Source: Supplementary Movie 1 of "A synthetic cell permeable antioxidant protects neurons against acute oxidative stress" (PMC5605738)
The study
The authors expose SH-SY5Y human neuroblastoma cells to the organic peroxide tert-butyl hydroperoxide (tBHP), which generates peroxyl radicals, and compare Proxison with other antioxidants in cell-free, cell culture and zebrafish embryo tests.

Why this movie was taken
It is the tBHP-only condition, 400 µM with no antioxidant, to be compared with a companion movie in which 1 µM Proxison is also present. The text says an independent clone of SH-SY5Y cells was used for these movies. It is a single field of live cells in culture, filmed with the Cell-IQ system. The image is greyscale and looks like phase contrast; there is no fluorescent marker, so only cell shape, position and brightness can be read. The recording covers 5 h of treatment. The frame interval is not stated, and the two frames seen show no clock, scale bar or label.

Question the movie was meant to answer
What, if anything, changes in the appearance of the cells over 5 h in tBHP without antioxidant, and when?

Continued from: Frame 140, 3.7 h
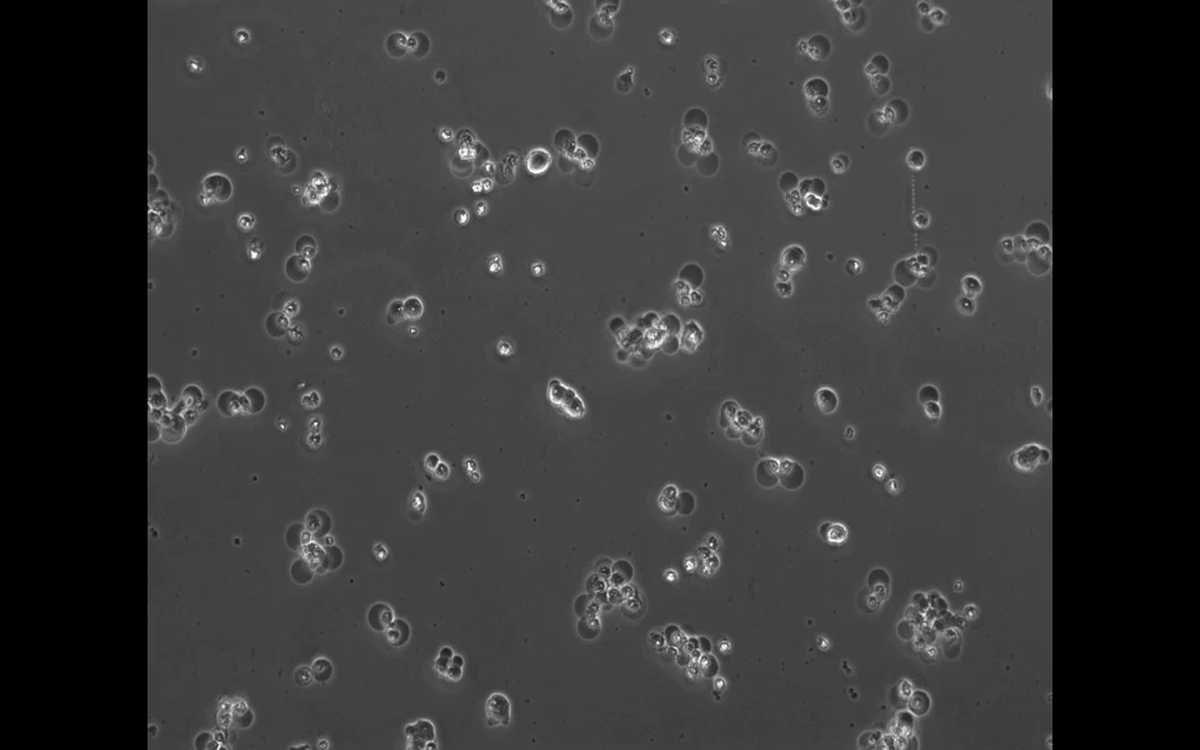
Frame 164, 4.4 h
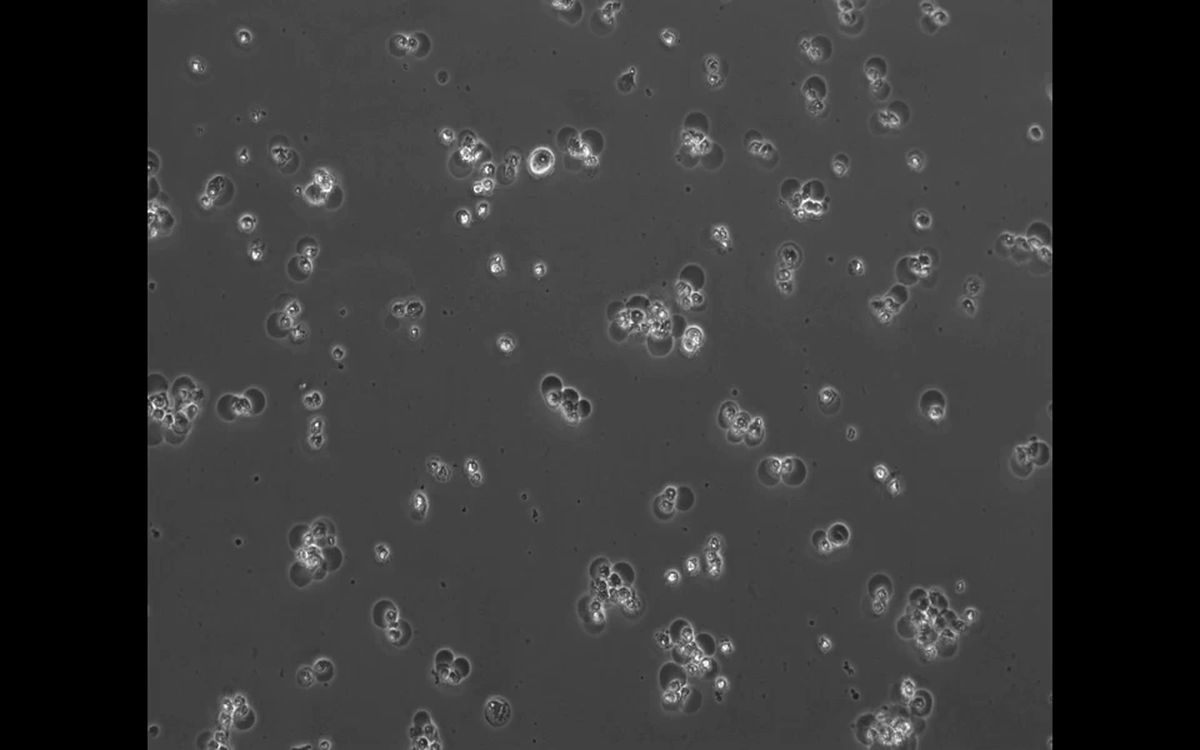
The last well-preserved cells are now losing volume control, and several seem to lose their contents. The elongated central cell, still refractile at 3.7 h, has small balloons by 3.9 h. By 4.4 h they are broad dark lobes and most of its halo has gone, as expected when water enters through leaky membrane no longer held by cortex.

The oval right of centre, which had ballooned and then swollen as one smooth body, becomes a pale disc around a granular body by 3.9 h. Its outline stays about the same size while the dark interior fades to the level of the medium, so its contents probably leaked out without the envelope collapsing. A blebbed cell at the lower edge takes a similar course: it swells into one smooth, round body by 3.9 h, then fades to a granular disc by 4.4 h. Smoothing in these cells is thus a stage of swelling, and a poor sign of repair.

The angular cell beside the central group keeps its corners until 4.0 h but is rounded and granular by 4.4 h, so its adhesion or cortical tension has failed. A bright round cell still holds, while most older balloons barely change, consistent with spent ion gradients.

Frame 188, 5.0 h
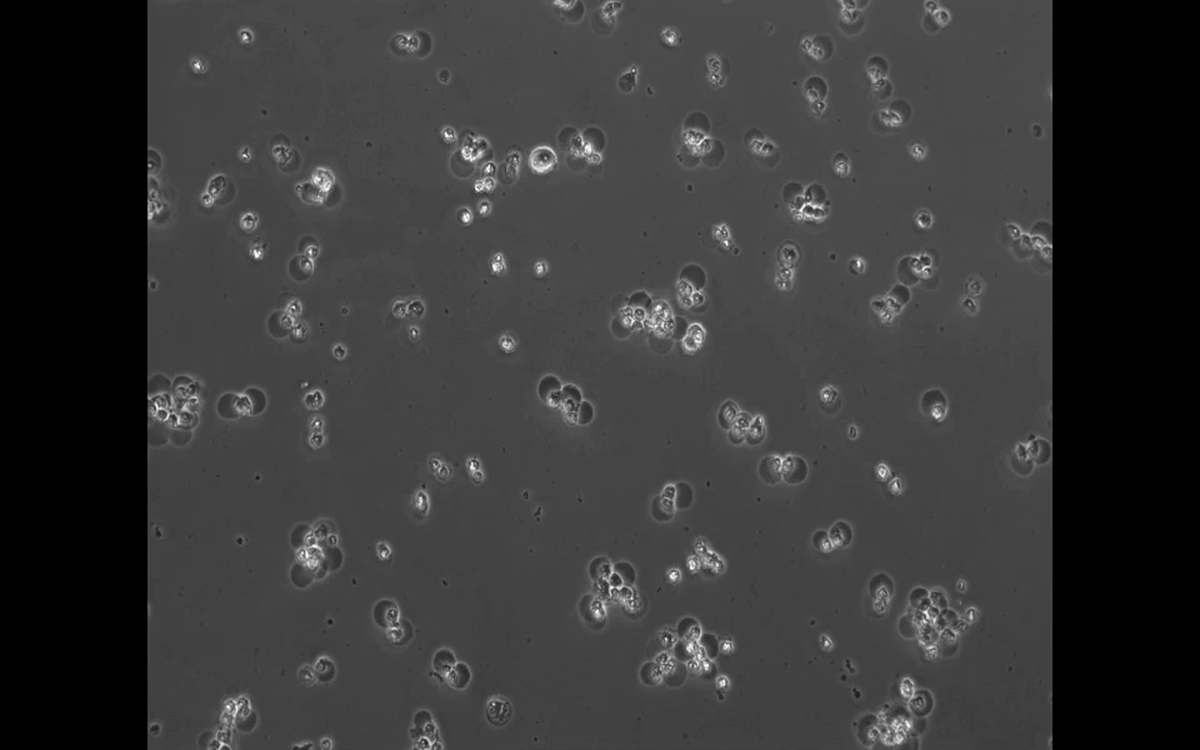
Most cells have reached an end state in which balloons hardly grow or retract, consistent with ion gradients and ATP already spent. One exception is a cell just below centre, whose lower balloon is still enlarging, so water entry has not stopped everywhere. What else changes is mainly merging of lobes and loss of contents. The three-lobed cell near the lower edge now has two larger lobes, and the elongated central cell also has fewer, broader ones, probably because blebs fused or drained into each other with little cortex left to separate them. A balloon under the central group has faded markedly while its outline remains, suggesting leakage. The ringed lobe of a pair at lower right has lost its sharp rim and taken on granular contents, perhaps as its internal barriers failed.

In the lower-centre group, one ballooned cell has swung against its neighbours, and a nearby string of small bodies has folded up. With no processes visible, passive drift of weakly attached remnants is likelier than migration. The bright round cell remains refractile, so susceptibility is uneven to the end. These changes are present by 4.7 h; outlines then stay the same. Without dye exclusion or caspase readouts, swelling favours oncotic death but cannot prove it.

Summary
SH-SY5Y cells keep their shape through adhesions, a tensioned actin cortex and ATP-driven ion pumps; peroxide can damage all three once glutathione defences are overwhelmed. At 0 h the cells were mostly compact and refractile, a minority were spread or angular, and some small bodies already looked dead. Until 0.6 h, cells both retracted and spread, but one dull oval ballooned by 0.3 h and had paled by 1.1 h. Blebbing appeared in a few cells by 0.7–1.1 h and in a substantial minority by 1.5 h, as cortex and membrane separated. From 1.9 to 2.3 h, many cells produced broad, smooth balloons, probably as water entered leaky, energy-poor cells. The spread left-edge cell held until 2.3 h and broke into lobes by 2.7 h, but a spindle-shaped cell had collapsed by 1.1 h and the lower-centre cluster was knobbly by 1.5 h, so anchorage alone did not predict resistance. The bright halo of intact, tall cells covered about 2.4% of the field until 1.8 h and about 0.9% from 4 h. By 3.7 h most cells were balloons around granular remnants. Later, the remaining resistant cells mostly failed, and old balloons merged, faded or mostly stayed put to 5.0 h.

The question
The cells change profoundly: they lose processes, bleb, balloon, then mostly become granular remnants beside low-contrast lobes. Blebbing starts around 0.7–1.1 h and is widespread by 1.5 h, ballooning is prominent by 2.3 h, and most cells look injured by 3.7 h. "When" is answered only coarsely: the movie holds 13 distinct images, roughly 25 min apart, each repeated, so steps within a gap are unseen.

In the companion movie, with tBHP plus Proxison, halo coverage stays at 2.4–2.8%, cells keep changing shape, and the ballooning seen here does not spread through the field. Several of its cells are knobbly from the first image to the last, so fine surface knobs alone are weak evidence of injury; broad balloons and loss of halo are better. The contrast supports oxidative injury as the cause, but it rests on one field per condition and no untreated control. Nor can shape separate death routes. In cardiomyocytes tBHP causes ferroptosis (PMC10509277), and ferroptotic cells round up and form a swelling bleb before rupture (PMC8167089), which resembles these balloons; SH-SY5Y cells given a much lower dose (50 µM for 2 h, then 48 h of culture) activate caspase-3 (PMC6303734).

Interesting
One cell in the upper left-centre, angular at 2.3 h, is round and strongly refractile from 2.7 to 5.0 h without balloons. It could be mitotic, better buffered or merely detaching. I am confident it differs, but not why. Likewise, the tripolar cell that retracted first, by 0.3 h, was among the last to bleb, at 3.5 h. DNA and glutathione dyes with longer filming would test whether reserve sets the order.

Balloons lose contrast in two ways. Some fade within one image step while keeping their outline, as in the oval right of centre at 3.9 h; others keep a dark interior or pale slowly over more than two hours. Slow leakage of protein versus abrupt permeabilisation would explain this, so ballooning need not mean rupture. Moderately sure. A cytosolic label with propidium iodide would time leakage; osmoprotectants, which delay ferroptotic death in other cells (PMC8167089), would test swelling.

Not every cell grows separate balloons to the end. The oval right of centre and the angular cell near the lower edge each put out a small dark bleb by 3.1 h, then became one smooth, swollen body, then a granular disc by 3.9 and 4.4 h. The bleb probably merged with the body, a variant of the same swelling rather than a separate route. Faster imaging with membrane and lipid-peroxidation labels, plus ferroptosis, caspase and ROCK inhibitors, would test this.

